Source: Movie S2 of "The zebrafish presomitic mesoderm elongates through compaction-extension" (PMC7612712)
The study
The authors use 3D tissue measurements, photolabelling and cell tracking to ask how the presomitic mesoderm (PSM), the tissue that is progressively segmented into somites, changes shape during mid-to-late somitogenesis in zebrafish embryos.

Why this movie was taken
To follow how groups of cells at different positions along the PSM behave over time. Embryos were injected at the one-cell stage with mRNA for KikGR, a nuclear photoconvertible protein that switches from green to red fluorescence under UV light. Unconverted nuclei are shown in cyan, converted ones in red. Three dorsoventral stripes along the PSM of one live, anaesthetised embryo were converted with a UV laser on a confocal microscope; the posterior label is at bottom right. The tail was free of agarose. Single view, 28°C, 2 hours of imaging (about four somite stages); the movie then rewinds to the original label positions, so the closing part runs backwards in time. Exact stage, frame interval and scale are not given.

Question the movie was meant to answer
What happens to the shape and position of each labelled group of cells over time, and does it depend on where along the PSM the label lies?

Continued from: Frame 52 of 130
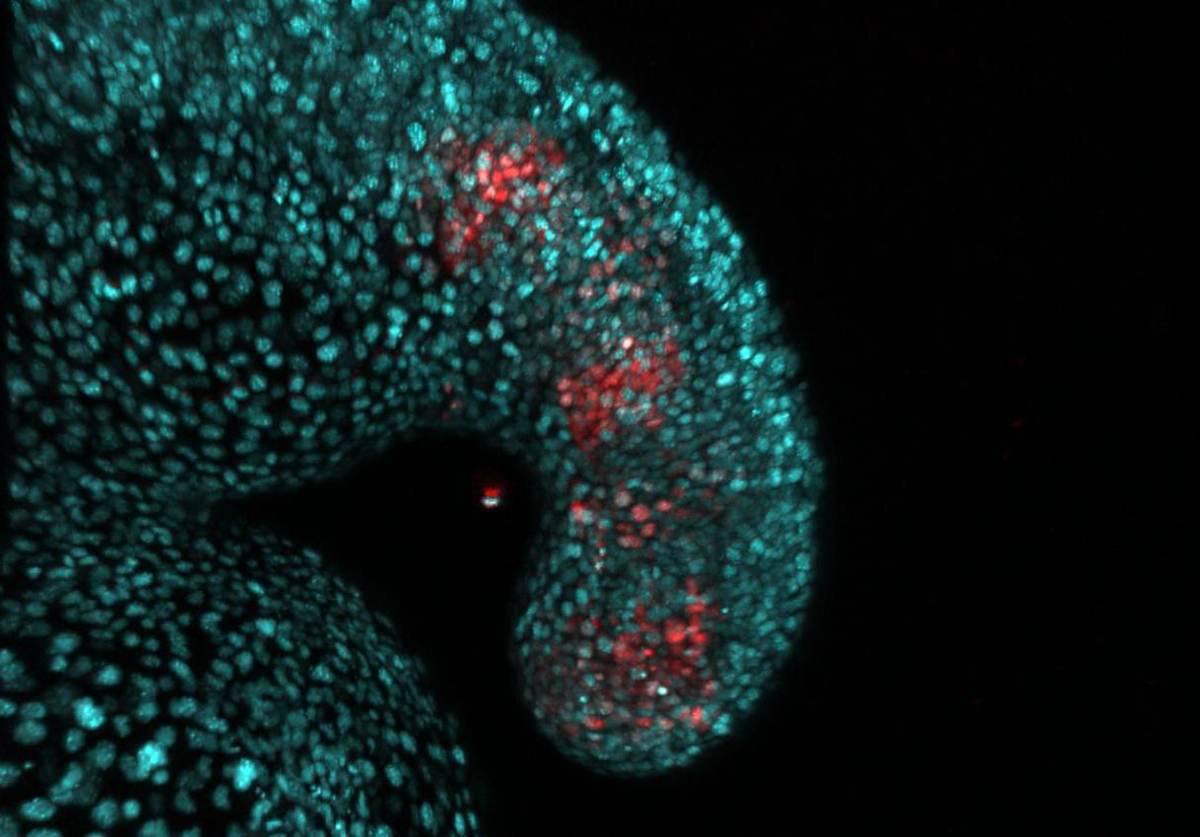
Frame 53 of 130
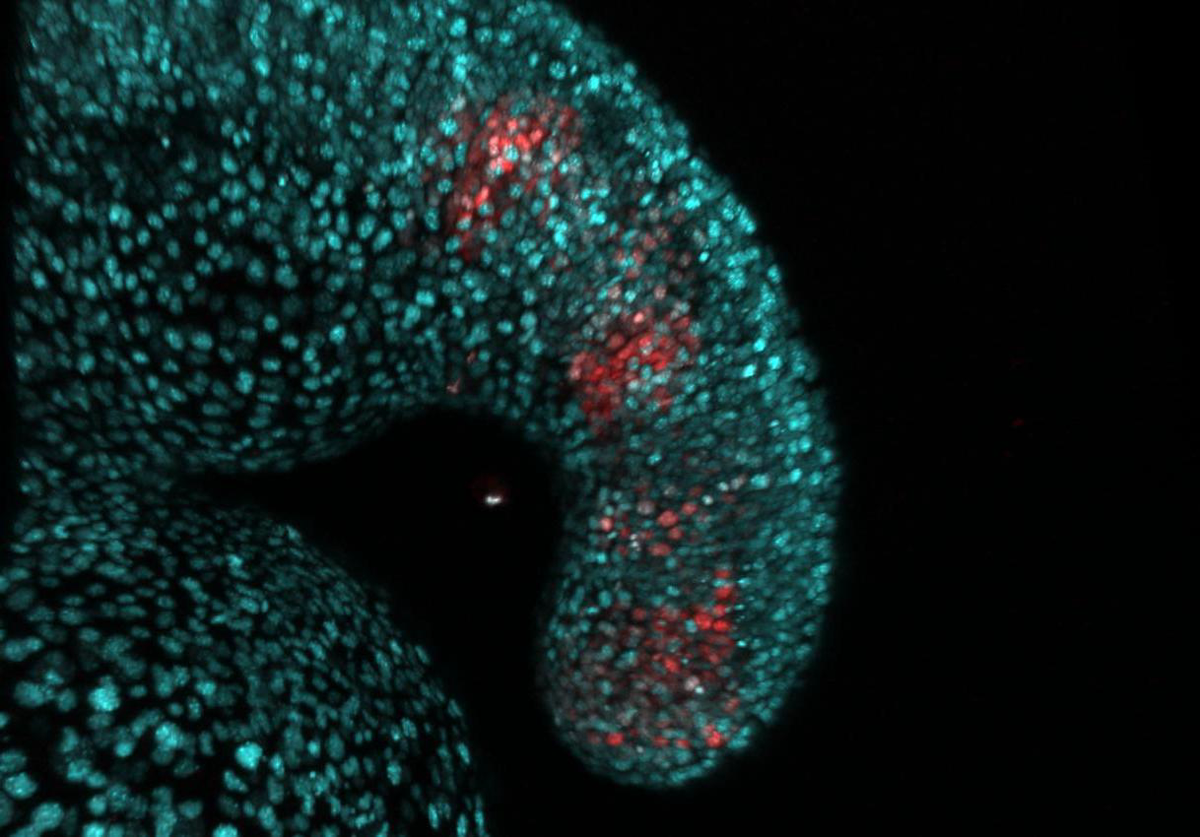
The tail keeps elongating, and the lengthening is again greatest posteriorly: the middle and posterior groups have separated further by nearly a tenth, while the anterior and middle groups separate by only a few per cent. Continued unbending, with the cleft widening again, would add some separation, but would not easily explain a dense posterior cluster that is itself longer. Its strongly converted nuclei now form a file running trunkward along the dorsal border of the PSM, as axial stretching with neighbour exchange could produce, though changes in focal depth could hide some nuclei.

The sparse row near the tip is probably not part of this stretching. Its nuclei have kept the same order and spacing for the last two intervals and its distance from the tip, while moving away from the dense cluster, just as the pale patches move away from their cores. It is probably the posterior member of the same superficial layer.

The anterior core is about a tenth longer dorsoventrally but no thinner, so compaction along the axis is not shown, and no boundary is visible. The middle core changes little in shape.

The pale patch behind the middle core moves farther tipward of it, supporting sliding between layers. The patch trailing the anterior core now almost abuts the middle core, an overlap in projection and not evidence of PSM mixing.

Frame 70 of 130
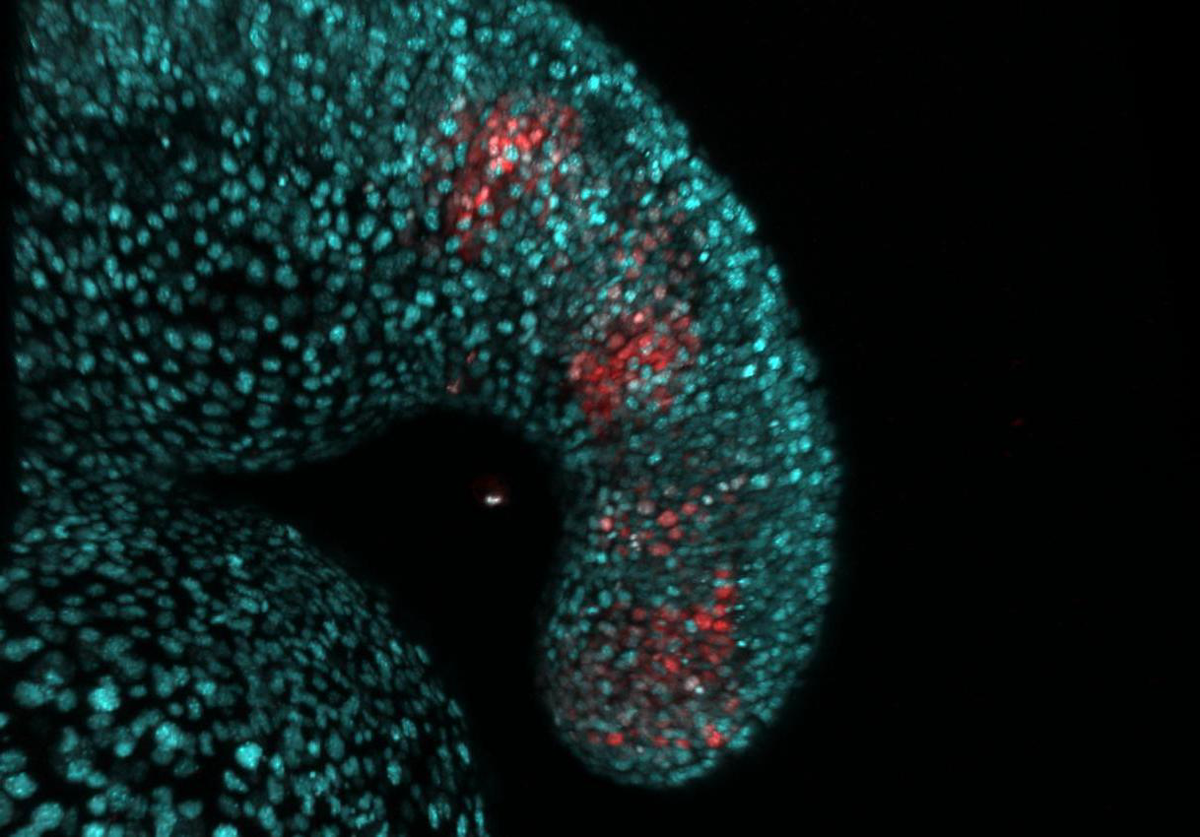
The PSM shows no visible change: all three labelled groups, the pale patches posterior to the two anterior cores and the tailbud tip keep the same nuclear arrangement. This state has already outlasted the earlier 13-frame holds, so it is probably the last recorded time point, shown again as the rewind begins. That fits five time points about 30 minutes apart, or roughly one somite stage each. If so, the next change should run backwards in time, and any shortening or regrouping must not be read as tissue behaviour.

As a probable end point, it shows that deformation depends on axial position. Even without the row near the tip, the posterior group has about doubled its spread along the axis, while its dorsoventral spread has changed little, so a slender stripe has become a nearly round patch. The middle core has thickened by about half but stays coherent, and the anterior core has changed least in proportions. Axial stretching with neighbour exchange probably explains the posterior change. In a single projected view, changes in depth or left-right width remain unmeasured, so tissue volume cannot be judged.

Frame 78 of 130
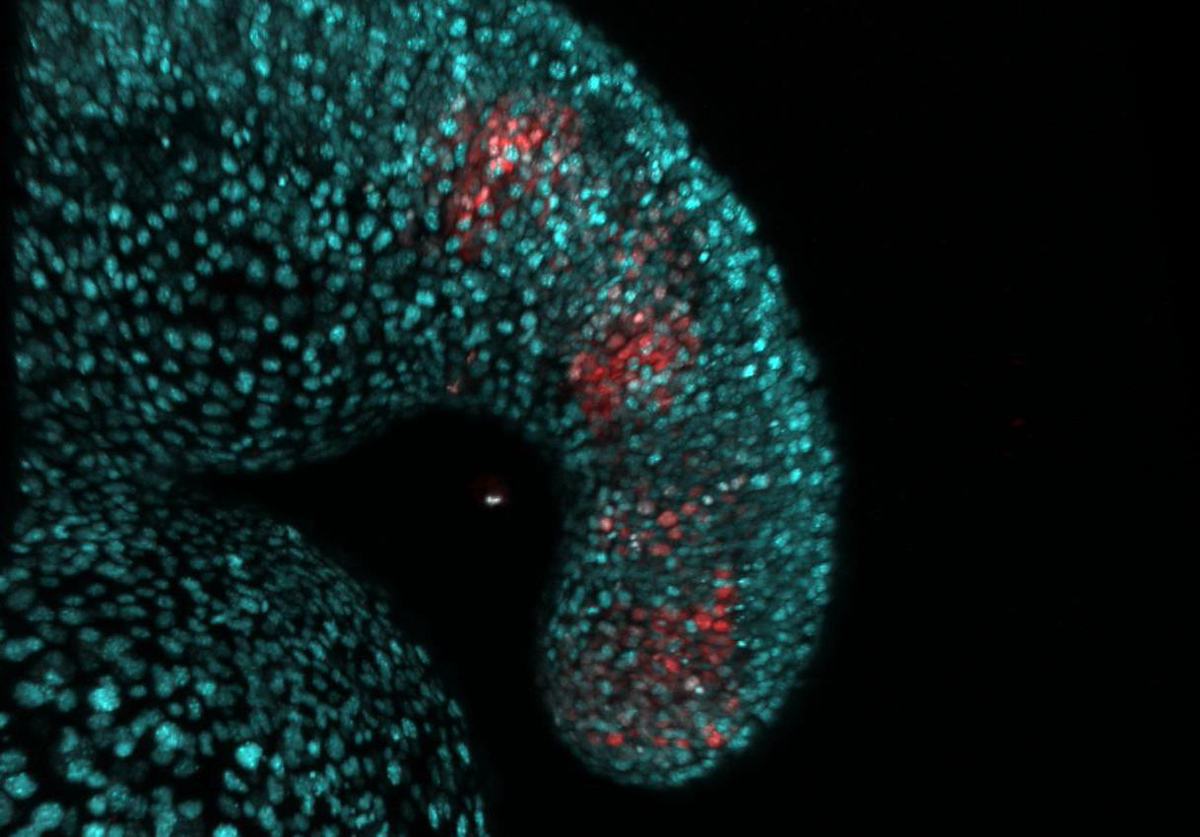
The PSM shows no visible change: the three labelled groups, the pale patches posterior to the two anterior cores and the tailbud tip all keep the same nuclear arrangement, and the cleft beneath the tail has not widened. This state has now lasted 26 frames, exactly two of the earlier holds. That supports the reading that the last recorded time point is shown once at the end of the forward run and again at the start of the rewind. The stillness therefore says nothing about whether elongation slows or the tissue stiffens at this stage.

If so, the biological record is already complete, with five time points and four intervals, matching about four somite stages in two hours. Any later re-curling of the tail or regathering of the posterior group would be the same deformation viewed backwards, and no new evidence about cell behaviour.

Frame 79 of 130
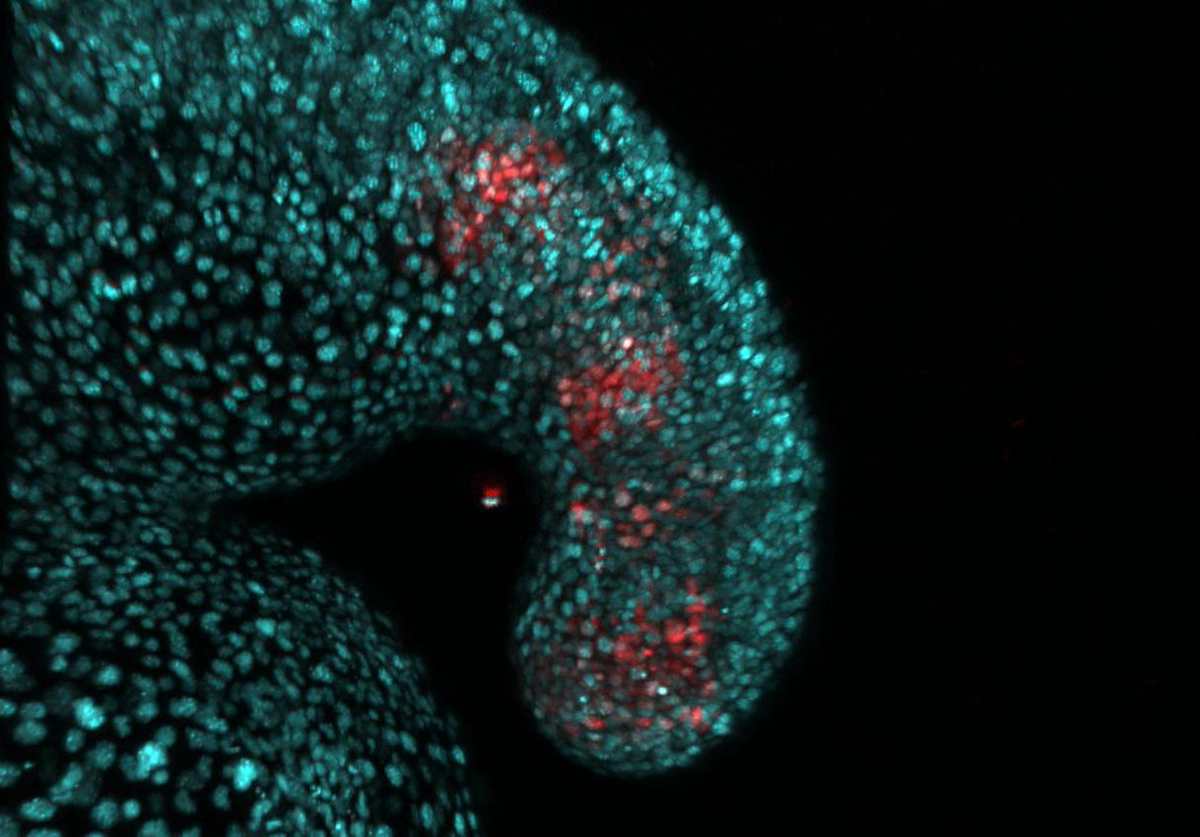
The tail appears to re-curl and shorten, but this is almost certainly the rewind: tissue that had been lengthening for four intervals reverses in all its trends at once, just when the doubled hold predicted. The state resembles the fourth time point, so no biological retraction should be inferred.

Read forward, this step again places elongation posteriorly. The middle and posterior groups lie closer together here than at the end point by nearly a tenth, whereas the anterior-to-middle spacing differs by only a few per cent. The dense part of the posterior group is also shorter and more gathered, consistent with stretching and neighbour exchange during the final interval. The anterior core is slightly shorter dorsoventrally but no thicker, so its later lengthening does not come with measurable narrowing along the axis.

The pale patch beyond the middle core sits closer to that core here, and the row near the tip closer to the dense posterior cluster; in forward time both move tipward relative to the PSM. Only relative sliding is shown, so skin moving posteriorly or PSM moving anteriorly beneath it would both fit.

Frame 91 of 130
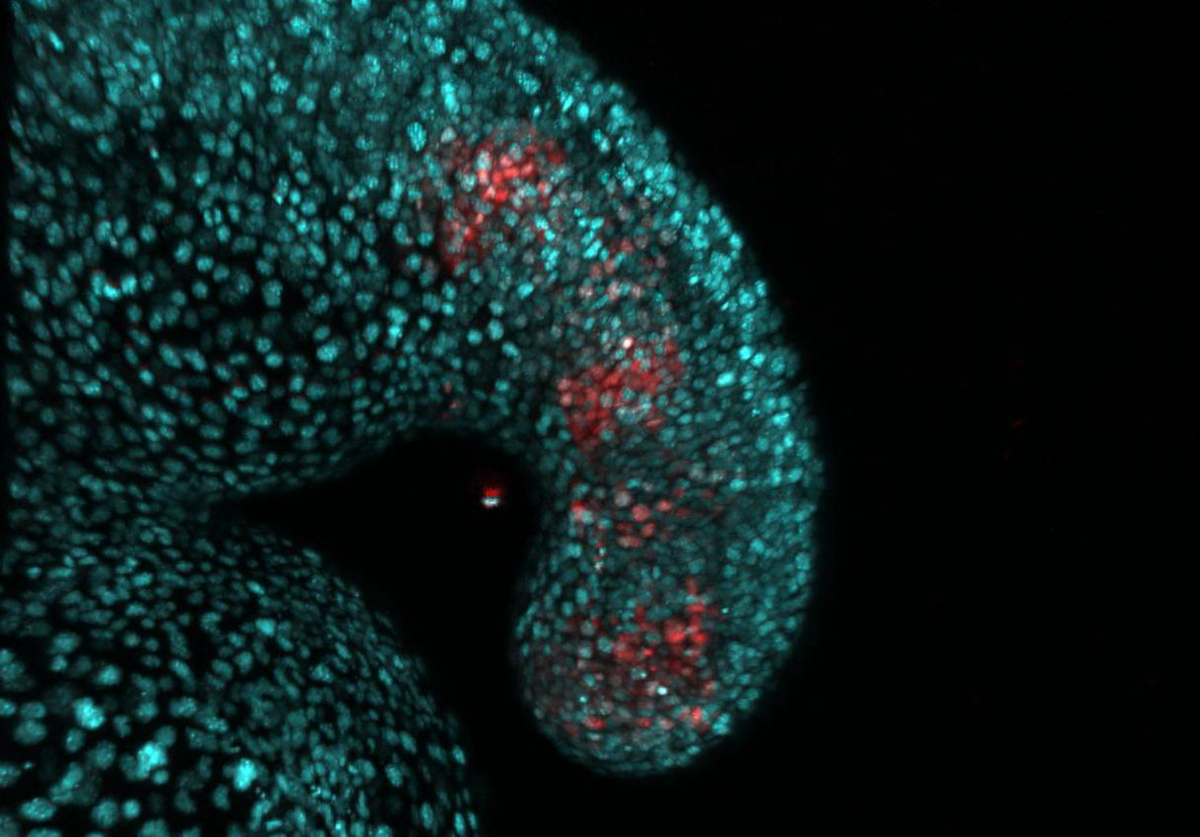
The PSM shows no visible change over this interval: all three labelled groups, the pale patches beyond the two anterior cores and the tailbud keep the same nuclear arrangement. This is most likely the fourth time point held during the rewind, so the stillness says nothing about the pace of elongation or the stiffness of the tissue.

The held state does show a limit on judging mixing. Even the coherent middle core has unlabelled nuclei among its converted ones, some of them bright and rounded like the surrounding surface nuclei. If skin does slide over the PSM, unconverted skin cells would come to lie above each core as converted ones move off, making it look interleaved in projection without any PSM cell changing neighbours. The same could inflate apparent mixing near the tailbud, and a row of converted skin nuclei near the tip would inflate the group's apparent length. The lengthening of the dense posterior cluster, judged without that row, is therefore the firmer evidence of deformation.

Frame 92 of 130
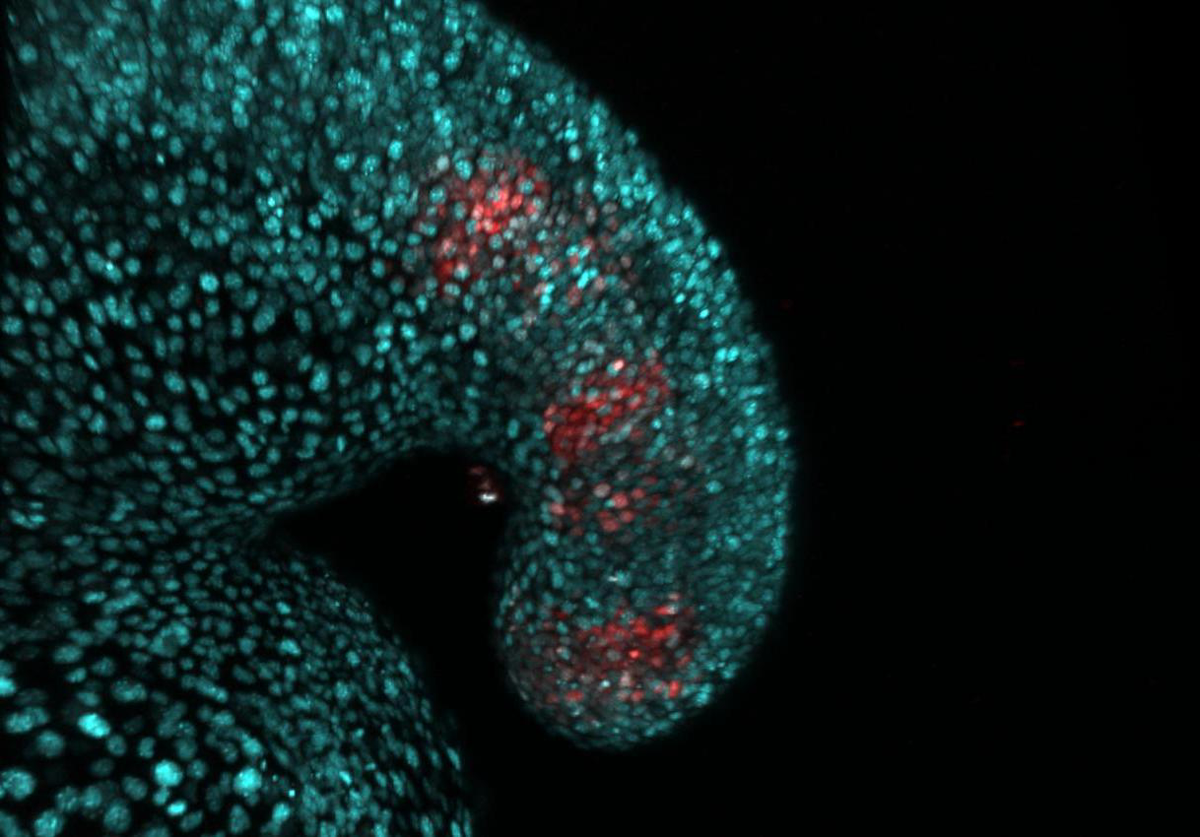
The tail appears to shorten and its cleft to close toward the trunk, but the rewind has simply stepped back to what resembles the third time point. Read forward, the interval again places PSM elongation posteriorly: the middle and posterior groups separate by roughly a tenth, the anterior and middle groups by about half as much. The dense posterior cluster is shorter along the axis here, so it lengthens forward in time. The middle core is a slimmer oblique stripe here, so it too thickens along the axis while staying coherent.

The step also sharpens the case for sliding layers. A bright nucleus on the anterior edge of the middle core stays with that core, and a cluster of unconverted nuclei beyond the anterior core seems to keep its distance from it. The pale nuclei lie among that cluster here but tipward of it later, and both pale patches shift relative to their cores by similar amounts, as does the row near the tip relative to the dense posterior cluster. Cells in a separate layer, probably skin, moving together would explain this better than random PSM mixing, though their depth is unmeasured.

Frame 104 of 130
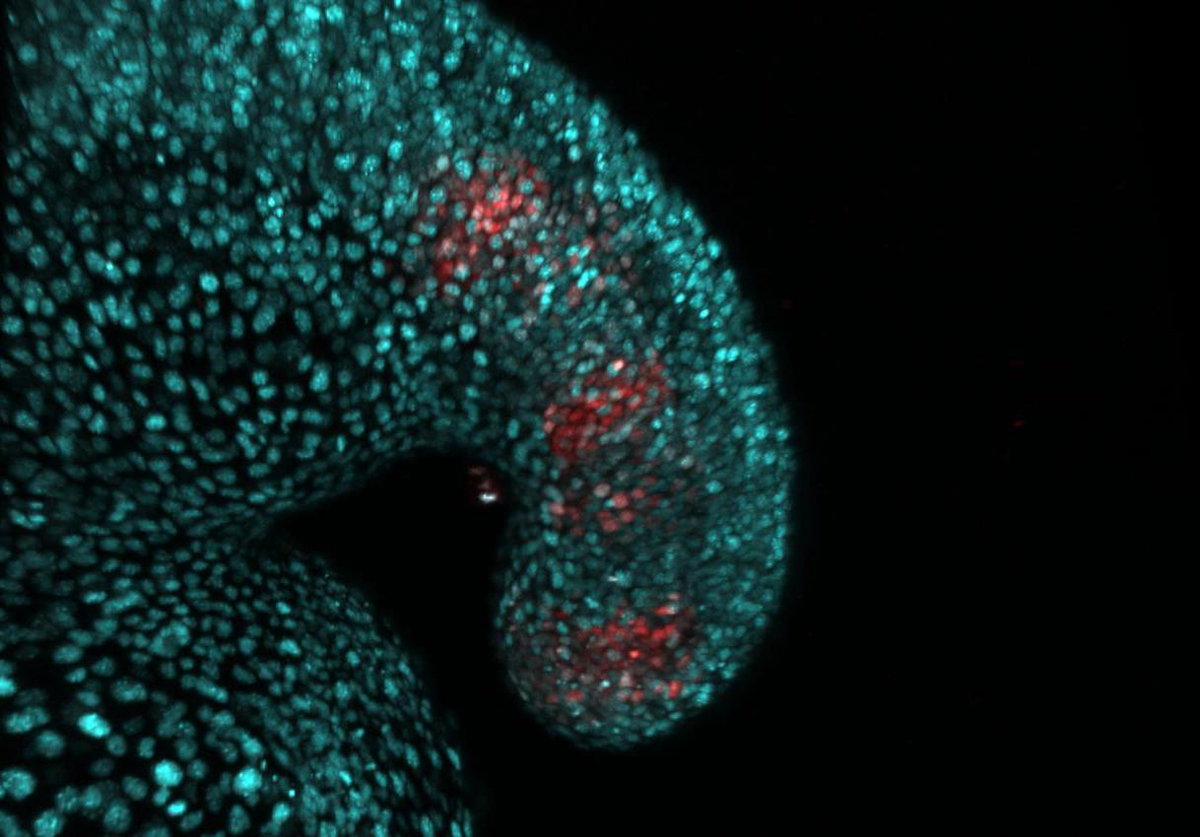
The PSM shows no visible change: the three labelled groups, the pale patches and the tailbud keep the same nuclear arrangement, and the cleft is no wider or narrower. This is the third time point held during the rewind, so the stillness carries no information about the pace of elongation or how freely cells move.

The held state does allow nuclei to be compared within one age. In the patch beyond the middle core, the partly converted nuclei are rounder, sharper and more widely spaced than those of the core, which crowd together and blur into one another. They look more like the surface nuclei around them, as flattened skin cells would, whereas the core resembles densely packed mesoderm seen deeper down. That adds to the case for sliding between layers, although some could still be PSM cells lying nearer the surface, and a single projected view cannot settle their depth.

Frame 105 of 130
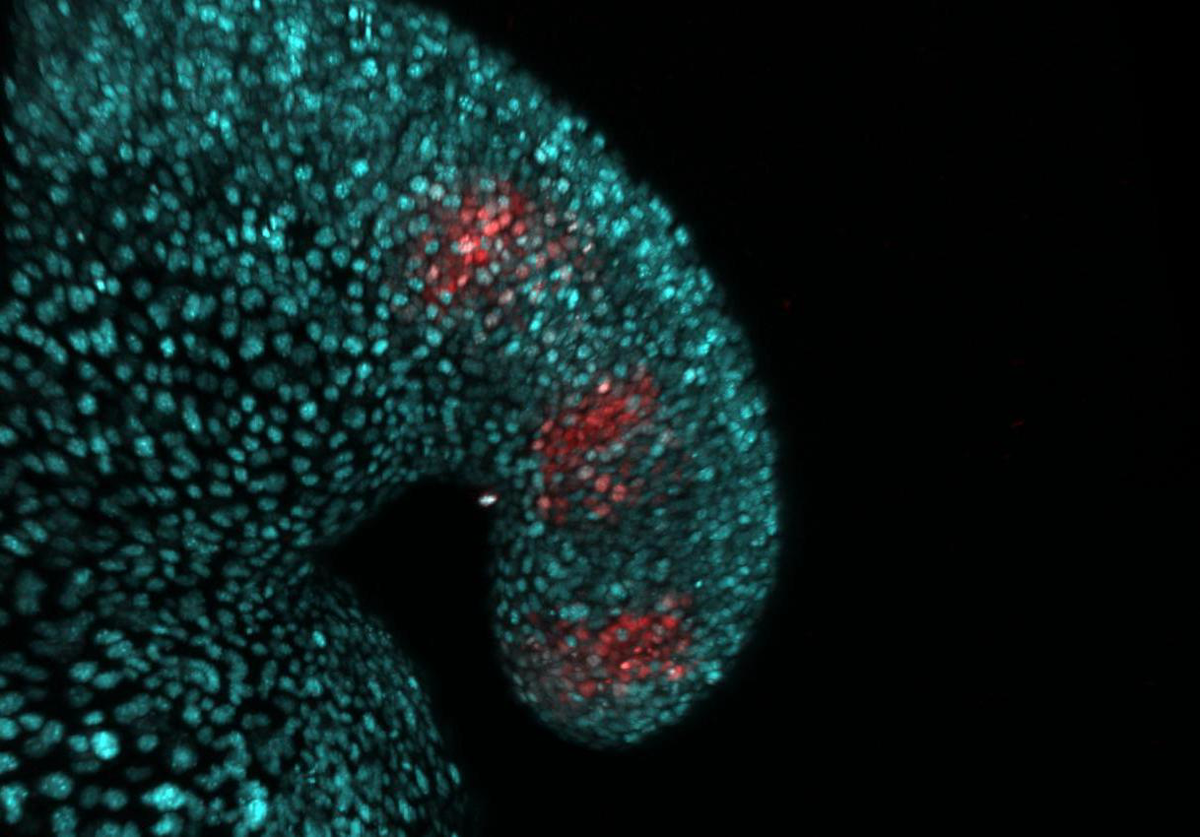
The rewind has stepped back to what resembles the second time point, so the apparent tail shortening is not retraction. Read forward, the embryo frees more tail from the yolk as the cleft deepens, but the PSM itself strains modestly: the anterior-to-middle and middle-to-posterior spacings each grow by only a few per cent. The dense part of the posterior group covers about the same length in both states, so this is a quiet interval for it.

The larger change is between layers. Here the pale nuclei almost join the middle core, those beside the anterior core lie closer to it, and the spaced row lies almost against the posterior cluster; forward in time all three sets move tipward and the gap at the middle core opens. Their convergence on the cores backwards in time suggests that each set was converted by the same UV stripe, through several depths, and then separated by sliding. Meanwhile the bright nucleus at the middle core's anterior edge keeps its place, as expected if that core stays coherent.

